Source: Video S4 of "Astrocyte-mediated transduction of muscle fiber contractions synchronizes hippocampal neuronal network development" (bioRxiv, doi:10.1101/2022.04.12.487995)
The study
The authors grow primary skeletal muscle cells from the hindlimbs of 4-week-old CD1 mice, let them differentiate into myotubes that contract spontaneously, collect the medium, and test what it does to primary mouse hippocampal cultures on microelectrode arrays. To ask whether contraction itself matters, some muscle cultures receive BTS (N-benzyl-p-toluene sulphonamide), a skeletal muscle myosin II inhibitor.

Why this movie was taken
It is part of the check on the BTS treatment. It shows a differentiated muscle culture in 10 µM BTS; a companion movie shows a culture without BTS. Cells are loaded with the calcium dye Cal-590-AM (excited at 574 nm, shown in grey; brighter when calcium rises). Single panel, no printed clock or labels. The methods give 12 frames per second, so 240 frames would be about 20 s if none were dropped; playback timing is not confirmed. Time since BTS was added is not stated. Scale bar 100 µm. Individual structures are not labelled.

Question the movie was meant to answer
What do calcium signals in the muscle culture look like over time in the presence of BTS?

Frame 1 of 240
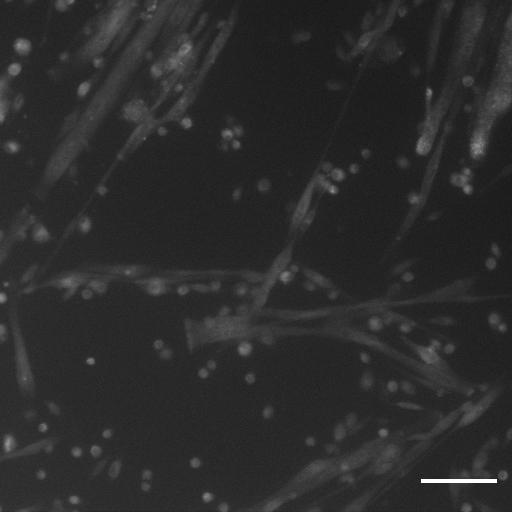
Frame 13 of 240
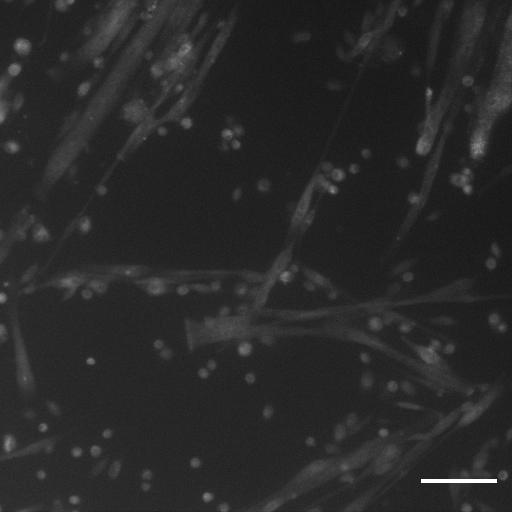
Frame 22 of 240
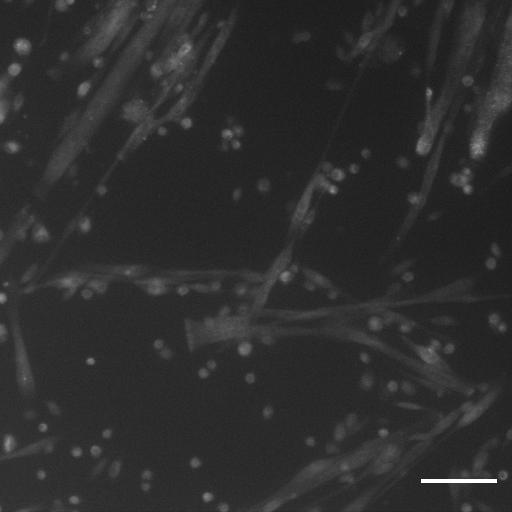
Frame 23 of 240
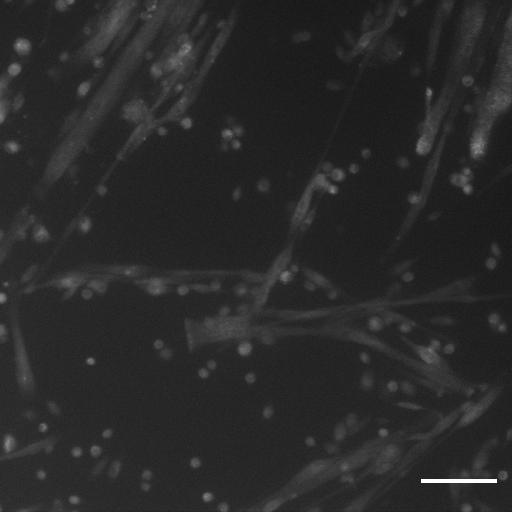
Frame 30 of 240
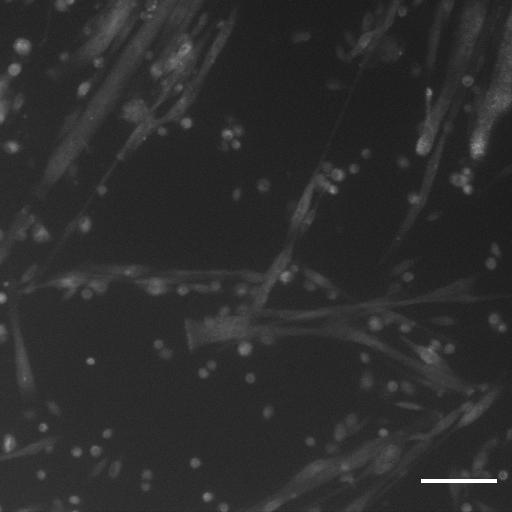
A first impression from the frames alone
Myotubes are silent although BTS acts downstream of calcium release. The frames show no rapid Cal-590 rise in any followed myotube over 240 frames, while at least five small cells in the same bath and focal field fire. BTS is known to act on myosin, after calcium release, so pure uncoupling predicts transients without shortening. Silence instead suggests (inference) an effect on excitability, loss of contractile or stretch-activated feedback onto calcium entry, or simply a quiet field. One field with no pre-drug record cannot separate these. It matters because the BTS control is meant to remove contraction only; if calcium activity also falls, calcium-dependent secretion could change too.

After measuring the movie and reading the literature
Muscle fibres silent under BTS; plotted trace isn't fibre
In one clip with the contraction blocker BTS, 0 of 13 followed muscle fibres show a fast calcium signal while at least three small round cells fire, and the single calcium trace the paper prints for BTS matches one of those round cells; whether BTS caused the silence is untested.

Skeletal myosin inhibitors are used to separate contraction from the calcium signal that triggers it. If BTS acted only on myosin, myotubes should keep flashing without shortening. Whether BTS itself causes silence cannot be tested here: there is no pre-drug record, no second BTS calcium movie and no stimulation.

What is seen: 0 of 13 followed myotubes shows a fast rise above 5 SD in 240 frames, with limits of 0.017-0.048 dF/F, after flicker correction. Three round cells fire 26, 28 and 79 times in the same field, so dye and analysis work. An unbiased map puts no fast activity on the followed tubes. One slender process at the right edge does fire and could be a thin myotube, making it 1 of 14.

In the no-BTS movie 5 of 11 myotube ROIs fire, but they form only three independent units, and 6 of 11 are silent, including the largest tube. The contrast goes the expected way yet does not rule out a quiet field.

The paper reports the fall: 73%, n=3, Fig 1E. The Discussion does not take it up and concludes that contraction is necessary. Its one BTS trace, however, matches the round cell at (378,322), frames 30-149, r=0.91, with 0.56 as the best match elsewhere; shifted traces reach at most 0.50 and the 13 myotubes at most 0.15. The plotted window ends before that cell's dense train from frame 161. The trace was digitised by eye, its time bar is about 7% off, and the blue control trace found no match in S3. That the cell is mononuclear is inferred from its shape and 20 um width; it could be a rounded myocyte. Where the averaged values were measured is unknown.

Two opened papers pull opposite ways. In mouse diaphragm 5 uM BTS shrank muscle action potentials to 10-20 mV, supporting reduced excitability. In C2C12 myotubes 50 uM BTS left stimulated calcium flux intact, and IL-6 release followed calcium, not contraction. If BTS lowers spontaneous calcium here, the medium control removes a secretion trigger along with contraction (inference).

I put reduced excitability at about 40%, a quiet field at 38%, mechanical feedback at 10%, poor health at 10%. Imaging the same myotubes before, during and after BTS with vehicle, plus field stimulation in BTS, would decide. Lost spontaneous but preserved evoked transients would place the fault in pacemaking or excitability; preserved spontaneous ones would mean a quiet field. The observation stands, the cause is open, and off-target BTS action is already known, so novelty is modest.

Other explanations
1. Quiet field or different culture, about 38%. FOR: 6 of 11 S3 ROIs silent; the broad firing S3 tube has only 3 transients in 240 frames, so rare firing could be missed. AGAINST: the paper's t-test (n=3), though ROI types are unstated.
2. Loss of contractile or stretch feedback onto calcium entry, about 10%. FOR: contraction falls 69% in the paper; tile displacement is lower in S2 than S1, 0.11 versus 0.27 px. AGAINST: nothing here tests it, and one literature search gave no direct support.
3. Poor health or dye handling of these tubes, about 10%. FOR: blunt ends, variable loading. AGAINST: baseline above background 14-36 grey levels versus 21 in the firing S3 tube.
4. Missed signal or display artefact, about 2%. AGAINST: limits 0.017-0.048 versus 0.7 dF/F for an S3 myotube transient.

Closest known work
Nearest: PMC5130989 (opened). Same: BTS at 5 uM shrinks muscle action potentials in mouse muscle, so it is not a clean uncoupler. Differs: adult innervated diaphragm, nerve-evoked; no spontaneous calcium in cultured myotubes under BTS.
PMC6200277 (opened, passages). Same: BTS as contraction control for myotube medium. Differs: 50 uM, electrically paced C2C12; calcium kept, and IL-6 release follows calcium, not contraction.
PMC13481002 (abstract only): blebbistatin lowers calcium buffering in atrial cardiomyocytes; other drug and tissue.
Left as new: silence of 13 followed primary myotubes in one BTS field beside firing round cells, and the identification of the source of the printed BTS trace.

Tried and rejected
Slow brightening as a BTS calcium signal: S3 does the same. Small bumps in bright-ended myotube 2 at frames 54 and 78: coincide with the firing right-edge process and stay below 5 SD. Displacement as contraction readout in the calcium movies: contaminated by intensity changes. Blue control trace in S3: no match. Treating 5 of 11 firing ROIs as independent: rejected, they are 3 units. First run of the trace test printed no numbers and was repeated.

